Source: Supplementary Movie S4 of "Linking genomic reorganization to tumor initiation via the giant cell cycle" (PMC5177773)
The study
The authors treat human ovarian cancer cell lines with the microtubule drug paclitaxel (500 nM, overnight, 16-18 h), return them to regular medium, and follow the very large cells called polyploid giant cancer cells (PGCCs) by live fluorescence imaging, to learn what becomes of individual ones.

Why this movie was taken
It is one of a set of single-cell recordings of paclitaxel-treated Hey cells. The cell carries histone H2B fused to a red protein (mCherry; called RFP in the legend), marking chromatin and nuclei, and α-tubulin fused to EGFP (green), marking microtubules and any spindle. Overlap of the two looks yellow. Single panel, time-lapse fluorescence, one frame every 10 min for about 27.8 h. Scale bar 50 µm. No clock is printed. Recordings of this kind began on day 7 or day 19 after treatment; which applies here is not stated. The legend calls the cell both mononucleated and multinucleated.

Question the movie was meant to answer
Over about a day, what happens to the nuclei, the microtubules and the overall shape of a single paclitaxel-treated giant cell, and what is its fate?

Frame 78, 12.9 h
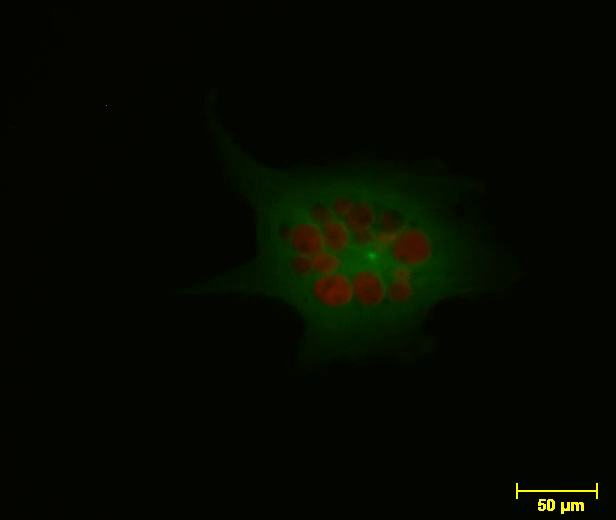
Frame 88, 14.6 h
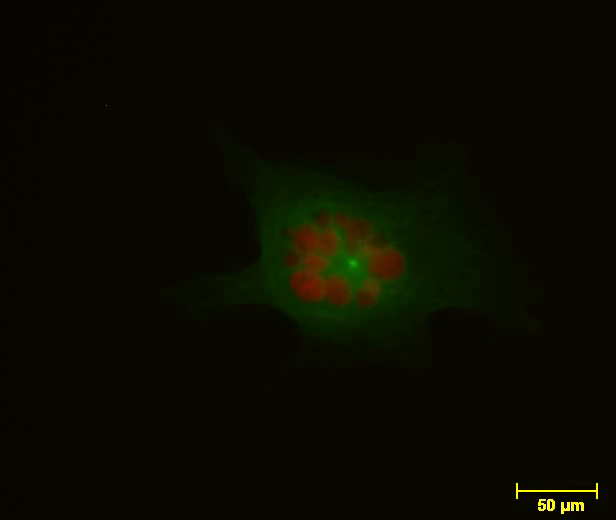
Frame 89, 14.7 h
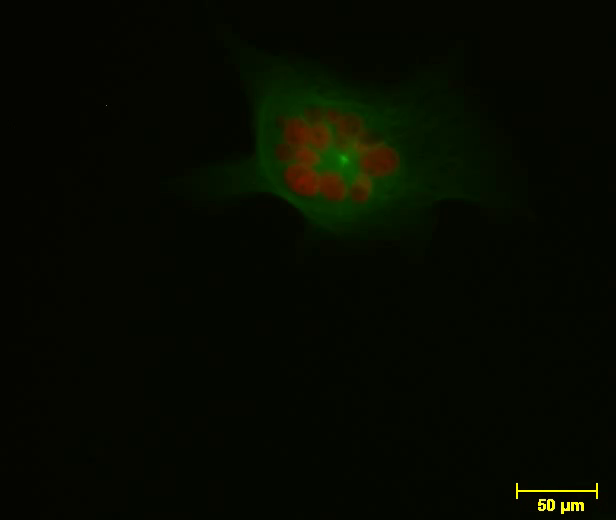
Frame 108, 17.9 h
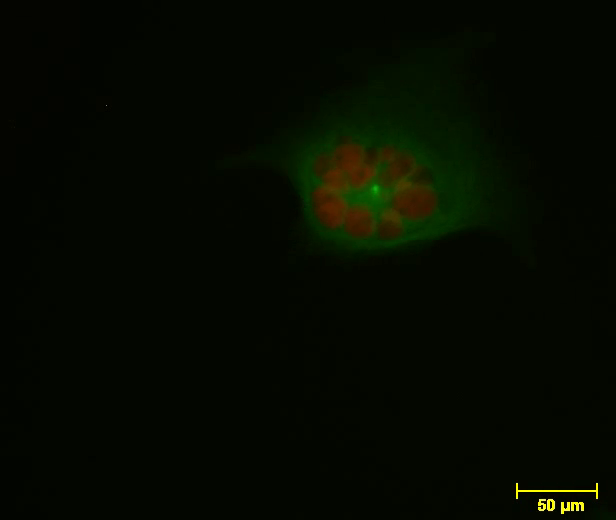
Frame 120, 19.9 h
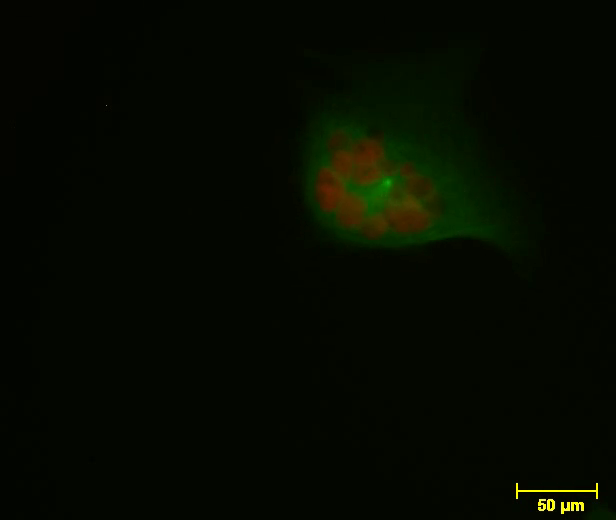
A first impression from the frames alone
The nuclei turn together in one sense for about 9 h while the cell outline does not turn. Seen: from 11.1 to 19.9 h the largest nucleus and the large nucleus on the opposite flank both move clockwise (as displayed) around the tubulin focus. The nuclei keep their order and the anchored front corners do not turn with them. The total is roughly 70 degrees. The nucleus close to the focus sweeps a larger angle than the far one, as expected when the focus is off-centre. Turning is slow or paused in mid-course and fastest after the last rear tail is lost at 18.3 h. Known: single nuclei rotate in other cells through dynein or actomyosin flow. Inference: a whole multinuclear assembly slips as a unit inside its cytoplasm, so the microtubule array may couple the nuclei mechanically. The turning force could come from cortical dynein, swirling actin or unequal tension from the arms. Neither the background nor a normal account of giant cells predicts this.

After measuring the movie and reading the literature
Giant cell's ring of nuclei turns together
In one drug-made giant cancer cell, ten tracked nuclei and the cytoplasm just around them turned together, the nuclei by about 65-70 degrees over nine hours before the cell died, while the cell's outer edge hardly turned until late.

What could not be tested comes first. Actin, dynein and myosin were neither imaged nor blocked, and the untreated movie was not opened, so this report establishes a movement and not its cause.

In this paclitaxel-treated Hey cell about a dozen nuclei ring a bright tubulin spot. The first reader saw the ring turn clockwise for the last nine hours before death while the outline stayed put. The pixels support this. All ten nuclei I tracked turn clockwise about the ring centre, by 44 to 84 degrees, with a common rotation near 70 degrees and unchanged order. Registration of the whole ring gives 64 degrees, with synthetic rotations recovered. The ring deforms too: 8-10 pixels remain after rotation. Turning pauses around 16-17.5 h and is fastest at the end. For the previous eleven hours the ring only wobbled by about 12 degrees.

Do the nuclei slip through still cytoplasm? I masked the nuclei and followed green texture outside the ring. Cytoplasm beside the nuclei turns 38 degrees, about half as far as the nuclei, and this fades to 2 degrees at 26-40 pixels. A control that rotates only the nuclei reads zero. So a perinuclear shell turns and shears against the outer cell. During the pause the outer cytoplasm moved the other way. Inside the ring the test failed. The outline barely turned until frame 104, then by about 12 degrees as the tail was lost, so reshaping may add to the late part.

Turning appeared in two of the four other movies opened. In S3A four tracked nuclei turn about 40 degrees counterclockwise and stop. In S12 one cell turns about 170 degrees counterclockwise, outline unseen. One clockwise and two counterclockwise cells give no common handedness, which weakens a fixed chiral drive. Surrogate tests make wandering unlikely, but the window was chosen after the fact.

The reader's suggestion that microtubules couple the nuclei is untested. Shared cytoplasm would do the same, one nucleus near the focus hardly sweeps around it, and a fixed giant cell in Figure 4 lacks a gamma-tubulin centrosome.

The source paper describes the rosette and spot. Its legends, Figures 1-4 and 6, Supplementary Figure S1 and the text passages searched do not report turning. The nearest paper opened, on Caco-2 cells, shows one nucleus rotating with its cytoplasm for over eight hours through actomyosin. What remains new is a whole ring of nuclei turning together in a giant cell: a new case of a known behaviour, measured fully in one cell.

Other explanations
1. Passive turning from reshaping and lost arms. For: fastest (13.6 deg/h) after frame 106, when the tail goes and the outline turns about 12 deg. Against: about 30 deg accrues over frames 67-88 with the outline at 0-1 deg. Likely adds to the late part; about 0.25 as main cause.
2. Slowly correlated wandering, not sustained drive. For: earlier swings, the pause, opposite hands, S3A stopping. Against: surrogates from the early hours reach 63 deg in 0.02% of runs, sign-flipped late blocks in 0.7%; but these use 1-h blocks and a window chosen after seeing the turn. About 0.2.
3. Microtubule array mechanically coupling the nuclei (first reader). For: central focus, order kept. Against: nucleus F, near the focus, sweeps only 1 deg about it; shared cytoplasm also turns and would explain the coupling; the paper's fixed budding giant cell shows no gamma-tubulin centrosome (Figure 4Af), although that is another cell. Needs microtubule removal; untested; about 0.2.
4. Nuclei slipping alone through still cytoplasm. Against: masked cytoplasm turns 38 deg nearby. Under 0.1.
5. Whole-cell or camera rotation. Against: still outline to 104; field jump under 1 deg. Under 0.03.
6. Independent nuclear drift. Against: 45 of 45 vectors same sign. Under 0.03.

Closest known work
Nearest opened: PMC12387757 (passages). Single Caco-2 cells: nucleus and cytoplasm rotate clockwise, about 50 deg/h, for over 8 h; actin and myosin II needed, microtubules not. Same: hours-long turning of nucleus plus cytoplasm in a spread cell. Differs: one nucleus, always clockwise, faster; no match for multinuc/binuc/polyploid. Its introduction cites rotation in melanophores and fibroblasts (those not opened). Left as new: a whole ring of nuclei turning as a group with its nearby cytoplasm in a drug-induced giant cell, in either direction.
PMC9957731 (passages): giant cells with rosette morphology; no rotation in the passage returned.
PMC13672370 (abstract; text query returned only affiliations): microtubule-driven deformation of nuclei after mitotic slippage.
From memory, unchecked: older reports of rotation in multinucleated cells and of dynein-driven rotation; not found in ten searches.

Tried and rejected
- Tubulin focus as rotation centre: 1-100 deg per nucleus; ring centroid used.
- First cytoplasm flow, nuclei unmasked: inner bands 34-32 deg for frames 106-120 were contaminated by nuclear shadows; replaced by the masked test, which gives 14 deg beside the nuclei there.
- Flow inside the ring: unusable.
- Outline principal axis: unstable.
- S3A rigid registration: spurious spike, -54 deg; tracks give about -40.
- S12 right cell: registration jumps by hundreds of degrees; dropped.
- Fixed handedness: rejected, one clockwise and two counterclockwise.
- Field jump as cause: rejected.

